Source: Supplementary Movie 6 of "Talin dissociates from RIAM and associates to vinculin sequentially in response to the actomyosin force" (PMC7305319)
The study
The authors use purified proteins, with no cells, to test how force from actin and myosin II affects the binding of two partners, RIAM and vinculin, to different domains of the adhesion protein talin. Glass is micropatterned with disks 5 µm wide, spaced 30 µm apart and coated with a talin construct. The construct carries an actin-binding domain through which actomyosin can pull on it.

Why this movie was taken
It tests one of three RIAM-binding regions, talin R7-R8. Three panels are stacked: top, mCherry-RIAM 1-306 without actomyosin; middle, mCherry-RIAM with actomyosin (AM: 2.4 µM actin, 50 nM myosin II); bottom, Alexa488-labelled actin in the AM condition. RIAM is at 100 nM. All panels use the ImageJ fire colour table, so colour shows fluorescence intensity (black/blue low, yellow/white high), not protein identity. One frame per 60 s, 0 to 1200 s on the printed clock. Scale bar 10 µm.

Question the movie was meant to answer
Does actomyosin change the amount of RIAM on talin R7-R8 disks over time, compared with disks without actomyosin, and if so by how much?

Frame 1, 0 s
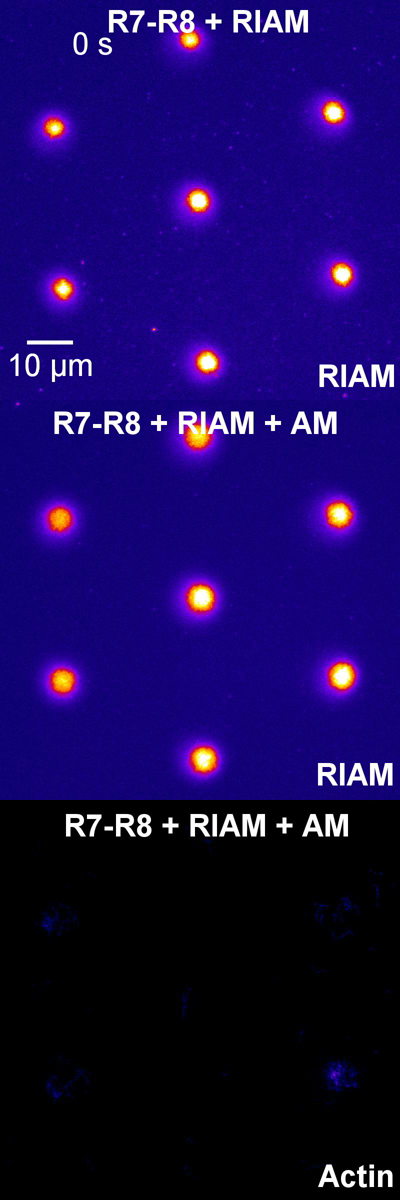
RIAM is already concentrated on the talin R7-R8 disks in both conditions, while the actin network that could pull on them has barely begun to form. R7 and R8 are folded helical bundles, with R8 inserted into a loop of R7. From other work, RIAM recognises the folded R8 bundle through a short N-terminal helix, whereas vinculin needs a helix that is buried until the bundle opens. Force that unfolds a bundle should therefore release RIAM, but R8's side-branch position is thought to shield it from tension passing along talin. The experiment asks which applies here, with actin filaments gripping the construct's actin-binding domain and myosin II supplying the pull.

mCherry-RIAM stands far above background on every disk, so the coated talin is accessible and binding-competent before much load is possible. The actomyosin disks are not uniform, since the two on the left carry less RIAM than the others; uneven talin coating or illumination could explain this. Many disk centres are near the top of the display range, which could mask small changes. Actin appears only as faint, short filaments and clusters, mostly around some disks and densest at one on the right. Little collective contraction is likely yet, though a still frame cannot report force.

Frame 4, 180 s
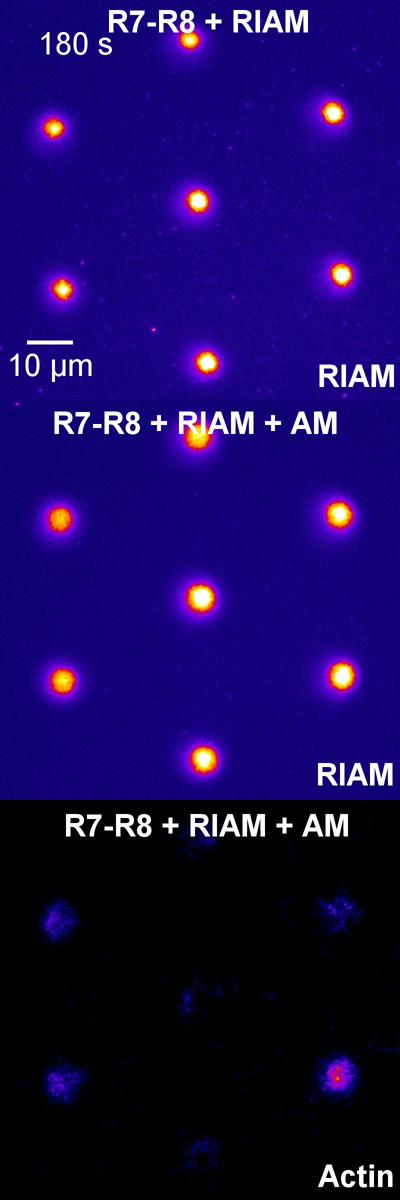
The talin disks are now capturing actin faster than the bare glass around them, probably as the construct's actin-binding domain holds filaments that grow or land there. Actin rises steadily from minute to minute on most disks. The disk that led at the start now carries a dense meshwork, brightest at its centre, while filaments between disks stay sparse and shift from frame to frame. Myosin may help by gathering filaments, but it is unlabelled, and elongation plus capture could explain this growth.

RIAM shows no visible change with or without actomyosin, even under the densest meshwork, so early actin accumulation neither displaces it nor blocks its access detectably. This does not yet show resistance to force, because bound actin is not a measure of tension, and saturated disk centres could hide a small loss. The two RIAM-poor actomyosin disks also show no clear dimming, and they gather more actin than the RIAM-rich central disk. Their lower RIAM was present from the start, so it cannot be attributed to this actin build-up.

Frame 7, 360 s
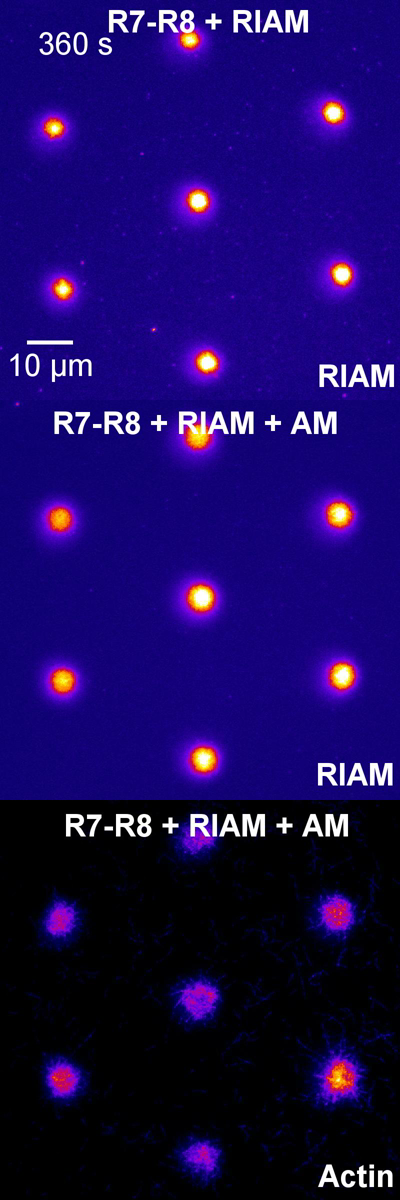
Every talin disk now carries a dense actin meshwork, including the central and lower ones that lagged at 180 s, so talin on every disk can bind filaments and the early differences were mostly in timing. The central disk gathers actin first in a patchy ring, then fills in by 360 s. Filaments fan outward from disk edges, as expected if talin holds one part while the rest extends over bare glass. Filaments between disks also become more numerous and longer, pointing to continuing polymerisation. Within such crowded meshworks, myosin probably has enough overlapping, anchored filaments to pull on talin, although no contraction is evident.

RIAM stays bound, but a first small loss appears with actomyosin. Its level is flat to 300 s, then all six measurable actomyosin disks are about 3-5% below their starting level at 360 s, while disks without actomyosin are unchanged. The two RIAM-poor disks, whose centres are not saturated, fall like the rest. Steady bleaching should have begun earlier, so the delay hints at an effect of actin, but a drop this small and sudden could still be a focus or lamp change.

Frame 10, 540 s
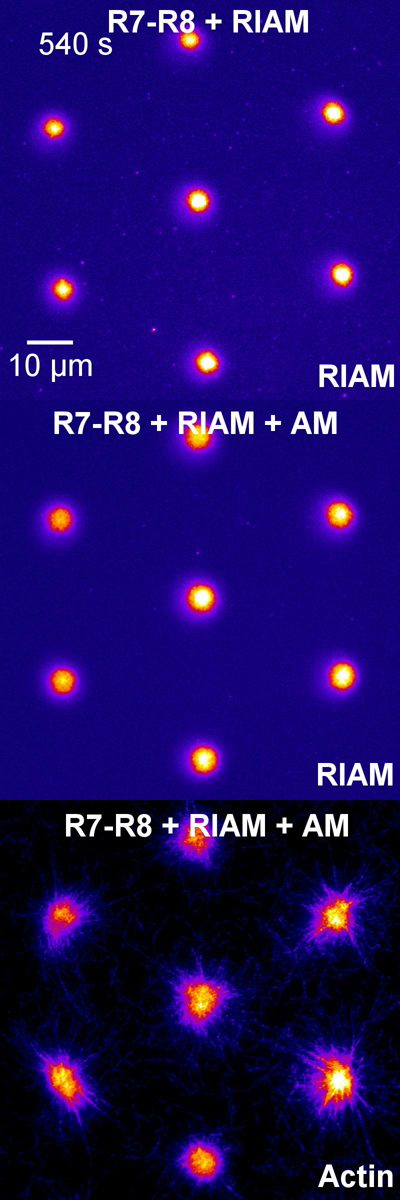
The actin meshworks are reorganising into star-shaped asters, the first architectural hint in this movie that myosin is pulling on them. At 360 s most disks held roughly round, felt-like networks. By 540 s straight, tapered bundles converge on the disks, the lower-left core is elongated, and the lower-right one has an intense off-centre core. Growth and capture alone would brighten the disks, but bundling and lopsided cores are better explained by myosin sliding filaments against talin-anchored ones. Unlabelled myosin and one-minute sampling leave this an inference. Polymerisation continues too, with longer filaments between disks; one reaches from the central disk toward its upper-right neighbour at 480 s.

RIAM patches stay round beneath the distorted actin, as expected for RIAM bound to talin fixed on the glass, but they keep losing signal. Actomyosin disks are now about 7% below their start, against about 1% without actomyosin, and the loss is gradual on all of them, so the dip at 360 s was not a flicker. R7-R8 therefore keeps most of its RIAM while probably releasing a little as load rises. Filaments binding R8 itself could also displace RIAM without force, since R8 is part of a talin actin-binding site (PMC4941051).

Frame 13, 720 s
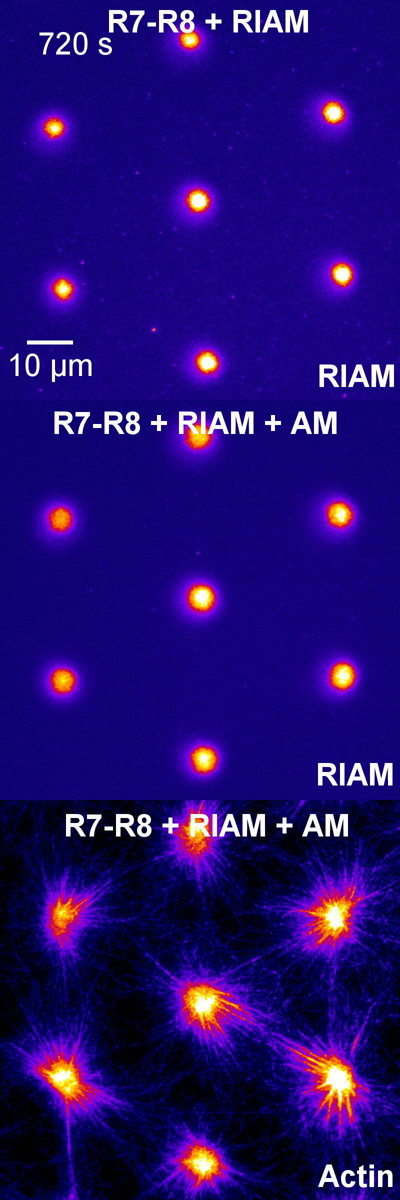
The separate asters are starting to link into a network anchored at several talin disks, a geometry in which myosin can build tension instead of simply gathering loose filaments. From 600 s, the central and lower-right disks send sparse filaments toward each other. By 720 s these are thick, aligned bundles that nearly meet or overlap between the two disks. Thinner strands span other gaps, including the one between the two right-hand disks. Continued polymerisation supplies the length, while myosin probably zips and aligns filaments where opposing arrays overlap. Because talin fixes both ends, pulling would straighten the bundles and load the disks sideways, though passive bundling could look similar. Most cores also reach the top of the actin display, so further accumulation there is hidden.

RIAM remains on every disk but is slipping away slowly, now about 10% below its start with actomyosin and about 2% without. The saturated centres of the brightest disks are shrinking, so they lose RIAM too. The two disks joined by the strongest bundles lose no more than the rest, so linkage between asters is not what sets the loss. A mild release fits an R8 that is shielded until R7 opens; R7 needs about 15 pN in single-molecule pulling (PMC4941051), which few talins may reach here.

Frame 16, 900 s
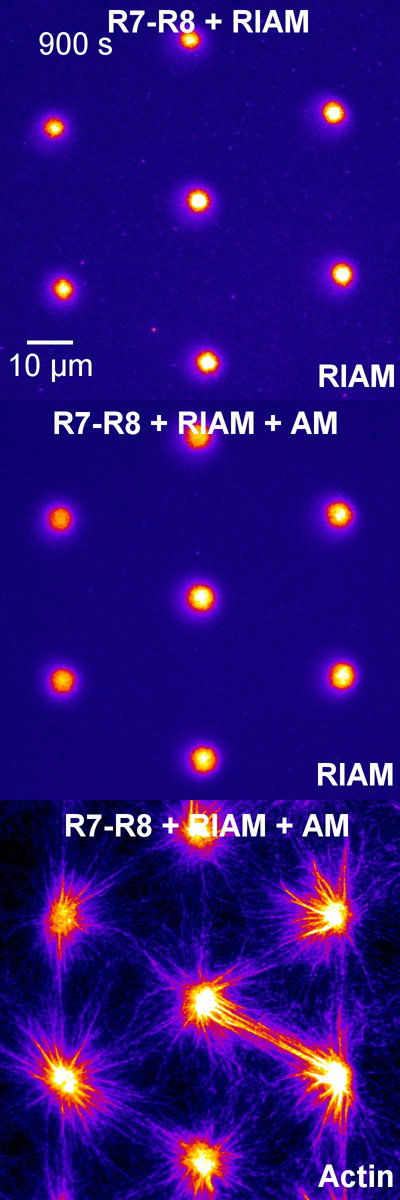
The two facing actin arrays between the central and lower-right disks have joined into one cable, so myosin could now pull the talin on each disk against the other. The bridge is continuous by 780 s and thickens from 840 to 900 s into several straight, parallel strands. Its straightness fits tension between fixed talin anchors, with myosin probably drawing overlapping filaments together, although passive bundling remains possible. Weaker links now span other gaps, notably from the central disk toward the upper-right one. The lopsided lower-left core becomes more evenly radial, perhaps because filaments now pull in several directions.

The cable brings no sudden RIAM release: loss continues at a slow pace, reaching about 12% with actomyosin against about 3% without. It is nearly the same on every disk, including the cable-linked pair and the two left ones, despite very different amounts of actin. Release therefore does not scale with visible actin or with cable attachment. Load may already be similar inside each meshwork, or a field-wide cause such as stronger bleaching in this condition may contribute; bleaching alone does not explain why loss began only after 300 s. R7-R8 still keeps most of its RIAM.

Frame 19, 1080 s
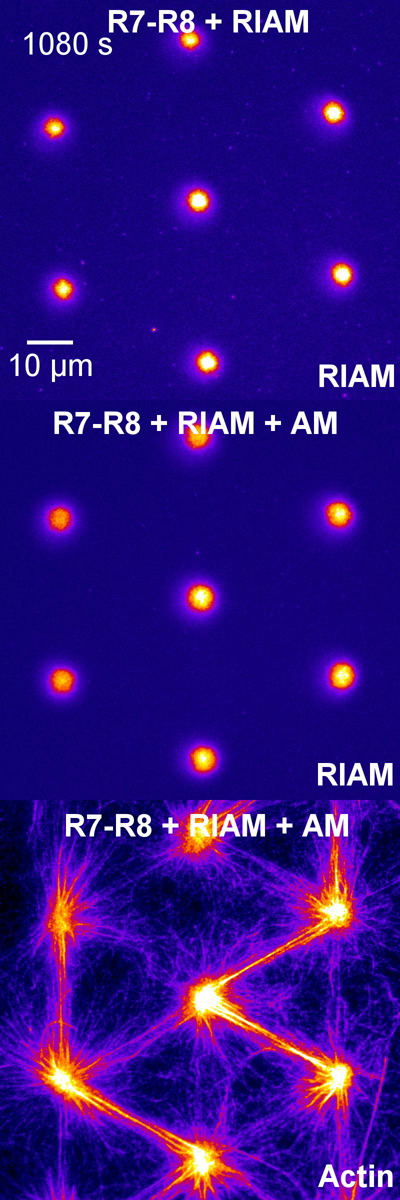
Actomyosin has linked most of the talin disks into a connected network, so opposing pulls probably now load many anchors. A faint link from the central to the upper-right disk at 900 s is continuous by 960 s and a thick cable by 1080 s. Cables also form between the two left disks and between the lower-left and bottom ones. As they thicken, the left cores stretch along their cables, probably as myosin aligns overlapping filaments. Links are selective: strands between the two right-hand disks stay thin, perhaps because stronger cables recruit nearby filaments. Curved bundles appear for single frames, some loose and one projecting from the lower-left aster at 960 s; with at least one end free, they contrast with the straight cables and strengthen the case for tension in the latter.

The two unsaturated left disks now carry cables themselves, giving a better test than the saturated pair linked earlier. Their RIAM stays round and keeps falling slowly, about 15-16% below its start, the same as on the other actomyosin disks and well beyond the roughly 4% fall without actomyosin. Cable formation does not speed it up. R7-R8 is thus shedding a minority of its RIAM under actomyosin, with no abrupt release as neighbouring disks are tied together.

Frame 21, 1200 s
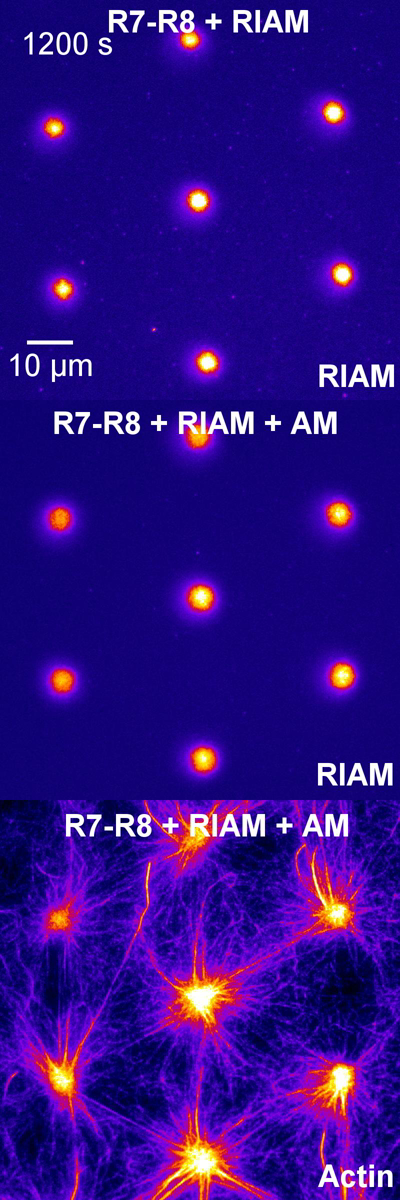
The actin network linking the talin disks is failing, probably because myosin pulls the cables apart faster than growth and bundling repair them. By 1140 s the cable from the central to the upper-right disk has splayed into wavy strands, and the one between the lower-left and bottom disks has thinned, while the central–lower-right and left-hand cables still hold. By 1200 s the first two are only faint strands and the other two are gone. Bent or hooked bundles now project from several disks, as expected when taut bundles break and go slack, which supports earlier tension. Cables lifting out of focus could explain some of the loss. Bright actin cores stay on most disks, though the upper-left one weakens, and the central one regains radial symmetry, so failure occurred mainly within the cables.

RIAM does not rebound as the cables fail, and ends about 17% below its start with actomyosin against about 4% without. Over 20 minutes actomyosin thus goes with a mild extra loss of roughly 13%, and most RIAM stays. This fits a shielded R8 that opens in only a minority of molecules. Persistent cores may keep pulling, which would explain the missing rebound. Tension per talin and the share due to bleaching or actin competition remain unmeasured.

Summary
This purified system works as a clutch: talin R7-R8 fixed to glass holds RIAM on its folded domains, while its actin-binding domain captures filaments that myosin can pull. RIAM already occupies every disk at 0 s, when actin is sparse. By 360 s each disk has gathered an actin meshwork, through filament growth and capture. From about 540 s the meshworks become star-shaped asters with tapered bundles, probably as myosin slides filaments against anchored ones. By 720 s neighbouring asters reach each other. A straight cable joins the central and lower-right disks by 780 s and thickens by 900 s, and most disks are linked by 1080 s. Between 1140 and 1200 s most cables thin, splay or disappear, leaving bent bundles, probably because contraction outpaces repair. RIAM patches remain round, and with actomyosin they fade slowly from about 360 s without a jump at cable formation or failure. R7-R8 therefore seems to keep most of its RIAM-binding fold while a minority lets go. In single-molecule pulling R8 is protected until R7 opens at about 15 pN, and then unfolds with it (PMC4941051), which fits a mild response.

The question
Actomyosin goes with a mild loss of RIAM from R7-R8. With it, RIAM is flat to 300 s, then about 3% down at 360 s, 7% at 540 s, 10% at 720 s, 12% at 900 s, 15% at 1080 s and 17% at 1200 s. Without it, RIAM falls only about 4% by 1200 s, so the extra loss is roughly 13%. The two unsaturated left disks agree (about 16-17%); saturated centres elsewhere make the whole-disk figures slight underestimates. Open background stays level in both conditions, and the delayed onset argues against steady bleaching as the whole cause, but illumination may differ between conditions and one field of each is shown. Measured the same way, RIAM falls about 56% from R1-R2-R3 and 49% from R11 with actomyosin in the companion movies, so R7-R8 is much the most resistant. The movie cannot show the tension on each talin, nor separate force from competition by actin, because there is no condition with actin but without myosin.

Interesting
First, straight cables join only some neighbours, then give way to bent bundles by 1200 s. Early links may recruit filaments and concentrate tension until they break. I am moderately confident about tension; laser-cutting a cable and watching for recoil, with and without blebbistatin, would test it.

Second, the upper-left actin core is about a quarter weaker at 1200 s than at its peak near 900 s, while most other cores stay bright. This qualifies my view that failure lay mainly within cables: talin–actin bonds may also have slipped there. Confidence is low, since filaments could have left focus. Z-stacks and an actin-binding-domain mutant would help. RIAM does not rebound there.

Third, RIAM loss is nearly identical on every actomyosin disk (about 16-18% at 1200 s), although the upper-left disk holds clearly less actin and cables reach some disks earlier than others. Local pull inside each meshwork may saturate early, before cables form, or a field-wide cause may contribute. Confidence is low with so few disks; an actin-without-myosin control, an R8 clamped against unfolding, and a bleaching control under the same illumination would separate these.

